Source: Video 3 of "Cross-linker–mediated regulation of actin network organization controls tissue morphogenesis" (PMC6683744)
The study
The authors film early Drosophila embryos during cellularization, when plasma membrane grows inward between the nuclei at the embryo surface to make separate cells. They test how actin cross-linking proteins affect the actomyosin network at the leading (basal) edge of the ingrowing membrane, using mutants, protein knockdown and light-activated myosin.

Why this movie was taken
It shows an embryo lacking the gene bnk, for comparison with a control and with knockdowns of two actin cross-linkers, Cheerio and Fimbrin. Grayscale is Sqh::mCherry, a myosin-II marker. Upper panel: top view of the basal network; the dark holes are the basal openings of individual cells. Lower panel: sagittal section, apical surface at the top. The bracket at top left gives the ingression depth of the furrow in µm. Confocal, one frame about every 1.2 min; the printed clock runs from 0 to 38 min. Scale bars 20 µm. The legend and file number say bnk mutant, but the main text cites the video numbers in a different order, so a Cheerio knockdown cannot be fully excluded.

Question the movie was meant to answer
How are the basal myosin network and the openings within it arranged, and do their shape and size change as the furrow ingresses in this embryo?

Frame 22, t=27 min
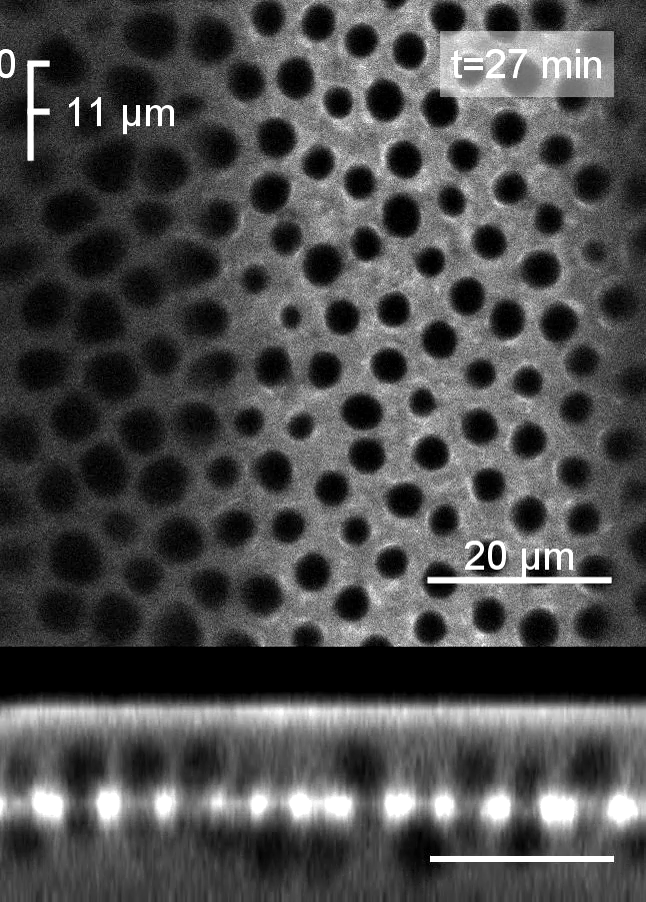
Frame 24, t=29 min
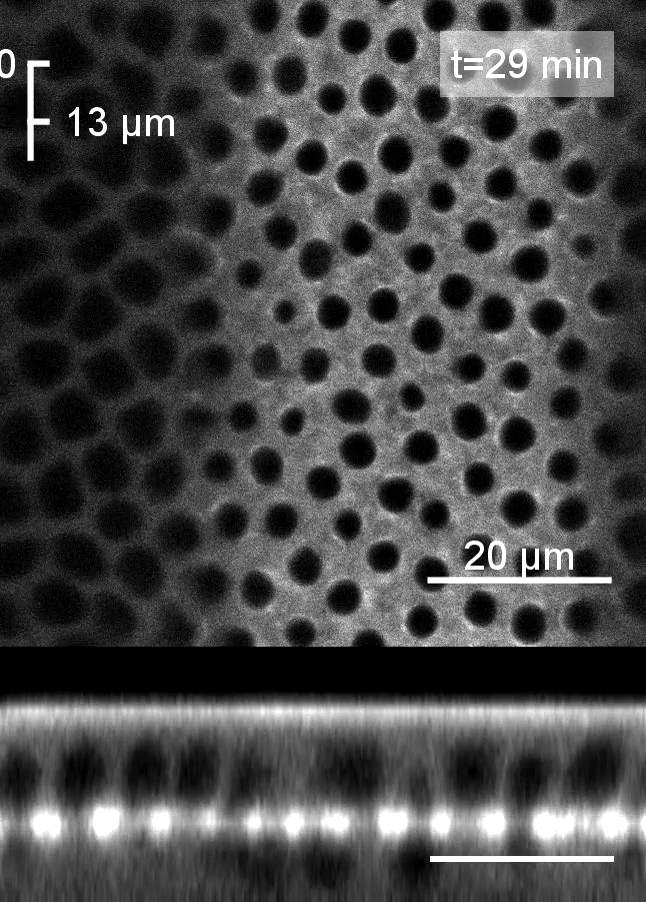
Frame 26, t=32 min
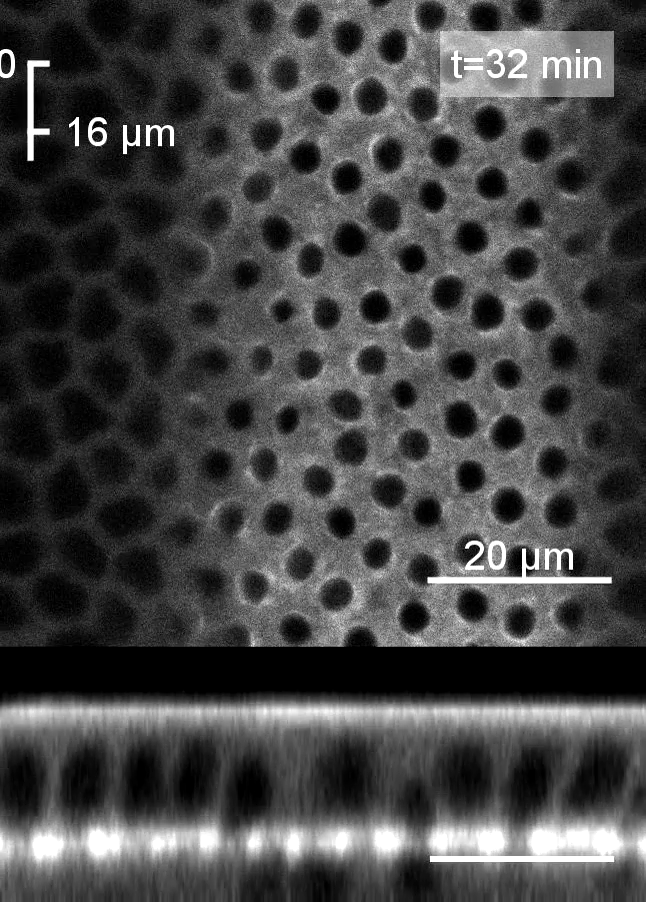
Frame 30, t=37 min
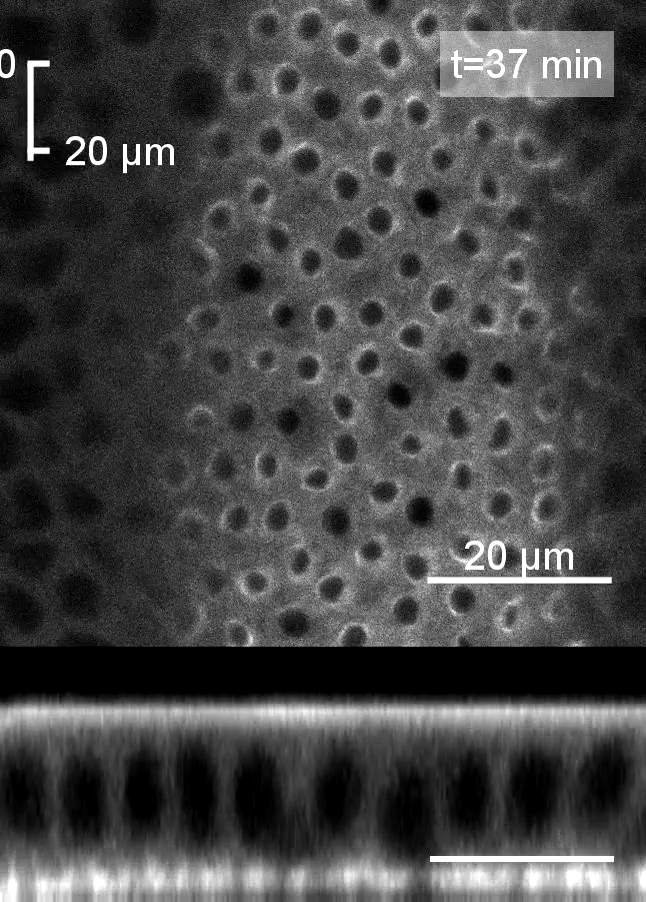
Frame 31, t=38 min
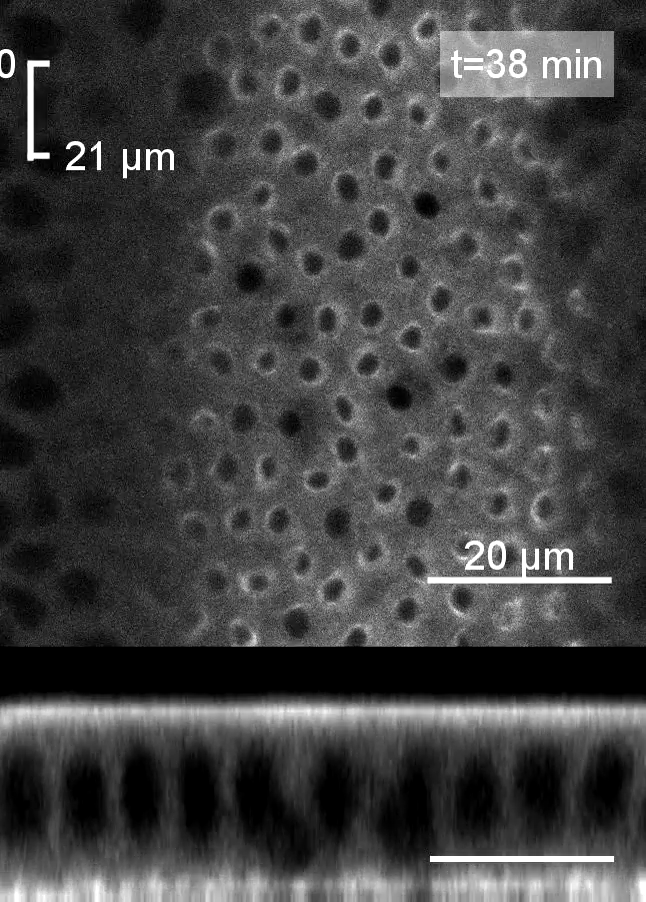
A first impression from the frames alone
Openings still plugged by a nucleus neither narrow nor gain a myosin rim; emptied neighbours do both. Seen: at about 33 min black and grey openings are similar in size. By 37 min the black ones stay near 3 µm and lack bright rims, while grey ones shrink to about 2.3 µm and become rimmed. At 38 min one opening turns grey without yet narrowing or gaining a rim. Established: loss of Bnk allows early ring constriction that can squeeze nuclei. Inference: the nucleus may be a mechanical stop, and ring assembly may also need an empty, cytoplasm-filled hole, so the lack of a rim is separate from the lack of closure. If so, nuclear exit times each ring locally. The alternative is that contracting cells expel their nuclei and slow cells are merely weak contractors.

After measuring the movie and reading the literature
Plugged cell openings stall near 3 µm
In a fly embryo lacking the bnk gene, the few cell-base openings that stay dark inside, probably because a nucleus is stuck in them, nearly stop narrowing at about 3 µm while cleared neighbours of the same size keep closing.

During cellularization, myosin rings at the advancing membrane front normally close after passing the nuclei. Without Bnk they narrow too early and trap nuclei. The first reader saw that, late in this movie, openings still black inside stay wide and rimless while grey ones shrink.

What cannot be shown comes first. There is no nuclear label or perturbation, only one bnk embryo, and timing does not reveal cause: 28 of 58 openings began narrowing one to three frames before crossing the grey threshold, 23 in the same frame and 7 after.

The size difference is real. Of 65 tracked openings, 13 were still black at frame 28, and 10 of those 13 changed by less than 0.05 µm/min; 10 of 13 sat between 2.8 and 3.3 µm. Grey openings of the same size shrank by about 0.2 µm/min, and no black one beat their median. Equally small openings were black earlier, so blur does not explain greyness.

The late openings had been the smallest: frame-20 diameter predicted clearing with rho -0.80 in 63 openings, and in each half of the field. They narrowed first, then stalled, and others overtook them. This disfavours simple weak contraction and fits a small pore catching its nucleus. The sagittal panel and histone-labelled Fig. 6E show pinched bodies or nuclei at the network.

Several results limit this. Three of 13 black openings kept narrowing, two to about 2.5 µm. Three of 57 cleared ones did not narrow. Two thirds of the speeding-up at clearing is embryo-wide, as shuffled times show. Clearing also varies across the field. In Fig. S1, stimulated bnk networks contract to 60% and deform nuclei, so the plug is soft.

The rim claim fares worse. The ratio differs, but control rims are strongest around black openings, rims grow as openings shrink, and black openings have darker surroundings, probably nuclear shadow. Six of 57 cleared openings lack a clear rim.

In one Cheerio-knockdown embryo, 23 openings behave similarly, more weakly. The control clears together. Double-mutant openings narrow with inferred nuclei below.

The paper reports trapped nuclei, mean areas and unequal openings (Figs 4-8), and rejects nuclear resistance for an earlier phase. Graf mutants also squeeze nuclei. What remains new is the individual stall and the reversal of size order: seen in this embryo, cause untested.

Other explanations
1) Weak contractors (rings expel nuclei; slow cells keep them), or contraction spent after an early start. About 20%. For: narrowing begins before the threshold in 28 of 58. Against simple weakness: late openings were smallest up to frame 22; spent contraction is not excluded.
2) Shared local timing or nuclear depth delays both clearing and closure. About 15%. For: clearing varies across the field (rho 0.54 with x), embryo-wide acceleration. Against: size relation holds within each half and after removing x; black and grey are neighbours.
3) Optical: dark nucleus broadens the hole and darkens its rim. About 5% for size, about 50% as a main contributor to the missing rim. For: dark halo. Against, for size: gradient-based diameter gives the same event-aligned course.
4) Small holes look grey through blur. Under 3%; rejected at matched diameter in V3 and V5 (0.05 early, 0.28 late at 2.8-3.4 µm).

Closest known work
Nearest: PMC6683744 (source; opened): same mutant, trapped bottleneck nuclei, averaged areas, unequal openings drawn. New here: opening-by-opening stall and late clearing of the earlier-smallest openings. PMC8081525 (opened, keyword passages): Graf loss gives hyperconstricted rings and bottleneck nuclei 'possibly due to premature constriction and squeezing'; ring acts on nucleus, no nucleus-on-ring stall in those passages. PMC6276876 (opened, keyword passages): basal myosin in gastrulation; no nuclear plug. PMC7814194 (search abstract only): fission yeast displace nuclei before ring constriction, a related kind of problem. Schejter and Wieschaus 1993 known only through the source; Reversi 2014 could not be opened.

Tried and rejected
First tracking merged neighbours 37/38 and was replaced; checks stopped on code errors and were rerun. Small-hole blur: rejected. Simple weak contraction: disfavoured. Rim needing an empty hole: not supported (control). The fourfold within-opening acceleration as proof of release: rejected, since shuffled clearing times reproduce two thirds of it. Lead-lag: no direction. Sagittal-to-top matching: unreliable after frame 22, so no sagittal nucleus assigned to an opening. V5 first pass (32 openings, quartiles) gave mixed early windows (p 0.3 and 0.6) and was replaced by 23 openings dark at the start. V7 statistics include faint detections; qualitative only.

